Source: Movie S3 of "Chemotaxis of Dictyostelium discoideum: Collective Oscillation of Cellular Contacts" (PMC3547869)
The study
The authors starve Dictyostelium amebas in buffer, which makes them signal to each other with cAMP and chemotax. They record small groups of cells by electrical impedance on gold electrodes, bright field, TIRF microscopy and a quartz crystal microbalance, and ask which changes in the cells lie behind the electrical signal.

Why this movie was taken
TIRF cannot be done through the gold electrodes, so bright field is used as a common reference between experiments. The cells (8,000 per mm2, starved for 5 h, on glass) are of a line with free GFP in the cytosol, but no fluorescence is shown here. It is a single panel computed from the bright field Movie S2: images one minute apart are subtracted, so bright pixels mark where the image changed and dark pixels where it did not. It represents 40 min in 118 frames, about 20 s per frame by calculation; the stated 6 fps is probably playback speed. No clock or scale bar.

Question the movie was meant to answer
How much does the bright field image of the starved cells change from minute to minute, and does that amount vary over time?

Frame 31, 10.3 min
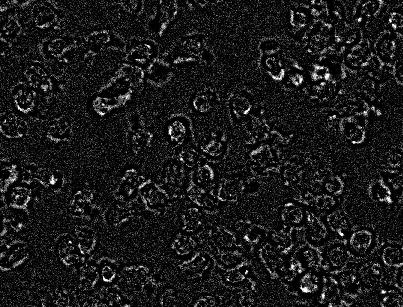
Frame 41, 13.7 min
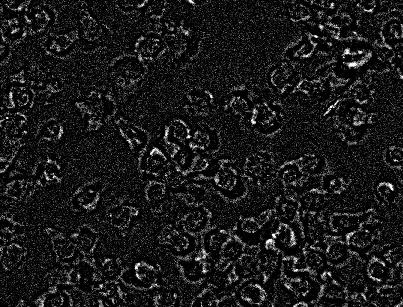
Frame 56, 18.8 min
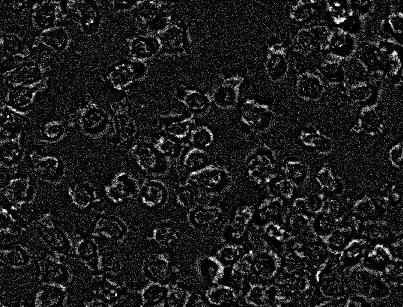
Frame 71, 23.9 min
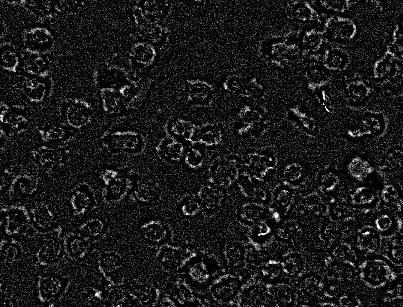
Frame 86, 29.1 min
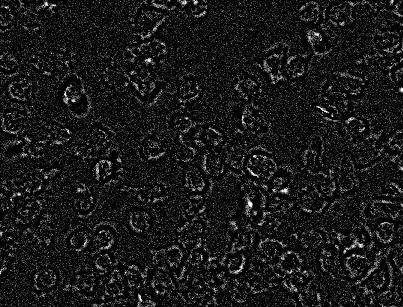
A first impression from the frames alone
A contact hotspot stays intensely active through three quiet phases of the population rhythm. Most amebas fade together in the lows near 18, 23 and 29 min. In nearly the same small area, a compact and very strong patch of change appears in most sampled frames from 13.7 to 30.8 min (clear at 14.7, 15.7, 18.1, 19.1, 20.5, 21.5, 22.6, 23.9, 25.0, 28.4, 29.1, 29.4 and 30.8 min). It shifts only slightly while neighbours crawl and change partners. The earlier notes describe single patches here but not their continuity across cycles. Possible causes are cells climbing on one another, a local source signalling outside the shared timing, an early mound, or a loosely attached or unhealthy refractile cell. Stacked cells also bend light more, which exaggerates small movements. The sampled frames do not prove that the same cells are involved throughout.

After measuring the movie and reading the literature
Bright jostling amebas make a lasting change hotspot
A patch of starved amebas that seems to ignore the shared rhythm is mostly one or two unusually bright cells jostling among neighbours, and the activity of the area still falls in each of the three quiet phases.

What could not be tested comes first: height above the glass, viability, cAMP, and a second field. The cell track was seeded by hand.

Starved amebas in this field quicken and slow together about every 5-6 min. The first reader saw a patch that seemed intensely active through three shared lows. The patch exists: it holds the strongest compact spot of the field in 32 of 51 frames and one of the top five in 48 of 51, and is never strongest before or after. In all three lows it stays above the rest.

Yet the area does not ignore the rhythm. In 3 of 3 lows its strongly changing pixels fall to about 0.7 of the preceding high, against 0.81, 0.69 and 0.58 in the rest. It follows the field with r=0.73 at about zero lag. It is a loud patch keeping roughly common time, though in the last low it dipped less than the rest. The bright cell taken alone is a weaker case: its link to the rhythm is not significant (p=0.23) and its steps shrink in only 2 of 3 lows.

Bright field shows the source. (Files s008 and s009 are swapped relative to their captions, and the difference keeps only brightening; checks.) Two bright refractile cells lie there at first; from frame 57 to about 92 one bright object can be followed as it rounds, stretches and overlaps neighbours. Identity is least sure at contacts. Its TIRF core is near background in 29 of 33 frames from 44 to 76, compared with 8 of 49 ordinary cells; in frames 77-93 only 1 of 17 is dark, because it lies over signal. By eye that signal is a neighbour's unbroken footprint, but TIRF cannot exclude contact of its own. Resting on others is an inference; a GFP-poor attached cell remains a serious rival, since GFP is uneven.

Brighter spots give larger differences anywhere in the field, so contrast contributes, but this patch exceeds that trend, so extra jostling is likely. Persistent patches elsewhere in the field are even stronger. A mound is unlikely, as the area returns to field level by frames 100-106.

The source figures for this experiment show whole-field sums only. Nearest known is the tenfold loss of adhesion to glass by this stage, which makes poorly attached cells expected. What remains is one example in one field, and a practical caution: a few bright cells can dominate local signal in subtracted bright field.

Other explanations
1) Local source signalling out of the shared timing: 0.05. For: level above the field in 3 of 3 lows; bright object itself not significantly locked (p=0.23), and the ROI dips less than the rest in the third low. Against: ROI falls in 3 of 3 lows, r=0.73 at about zero lag. Untested: cAMP.
2) Early mound: 0.03. For: cells in contact. Against: ROI down to field level by f100-106, cells separate.
3) Passive, loose or dying cell as sole cause: 0.1. For: refractile, no clear footprint in 29 of 33 frames f44-76. Against: it stretches and re-rounds. Viability untested.
4) GFP-poor but attached cell: 0.35 as the reason for the missing footprint; compatible with the main explanation. For: 8 of 49 ordinary cells equally dim; uneven GFP stated in Methods. Against: refractile look and overlap with intact footprints, perhaps a later footprint.
5) Processing artefact: 0.02. Against: concrete cells in bright field, no repeated frames.
6) Different cells in succession: true for f41-56, when two bright cells contribute; not excluded at the contacts in f76-86, where identity is hardest.

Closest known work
Nearest, opened by keyword passages: PMC4172474. Substratum adhesion of wild-type cells falls at least 10-fold in the first 6 h of development. Same stage, so poorly attached cells are expected; it uses shear and force assays. What is left as new is only one example, in one field, of a bright footprint-poor cell making a lasting patch in subtracted bright field.
PMC3547869 (source, opened): same rhythm, whole-field only.
PMC7377449 (opened): developed AX4 cells unable to adhere to PEG gel float and stay in clumps; different substrate and strain.
PMC9197732 (opened, review): aggregation-competent cells can move with a footprint below 10% of the cell surface; no stacking in the passages read.
PMC4938087 (opened): cAMP waves depend on F-actin and substrate attachment; no local patch in the passages read.
PMC7213982 (opened): contact following in a non-chemotactic mutant.
PMC6408547 (abstract only): activity centres in denser areas.

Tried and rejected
Rebuilding the difference movie from s009 failed (r about 0.05): that file is TIRF; s008, scaled by 1.2, fits. The automatic blob tracker jumped to a neighbour after f55; a hand-seeded centroid track replaced it. Bright blobs in general v ordinary pixels in TIRF: no difference. Uniqueness rejected: upper-right patch 0.070 over the early lows, mid-field 0.062 over the late lows, ours 0.044 over its own. My earlier claim that the bright cell itself slows and speeds with the rhythm is withdrawn: p=0.10 for steps, p=0.23 for the correlation. Removing the bright object does not return the ROI to the field average (0.026 v 0.016 in lows), though it matches the crowded lower right (0.025). Best TIRF-BF offset was 6 px in y; with that shift the near-background count (<=7) in f44-76 is 27 of 33 instead of 29. Stage drift was not measured.

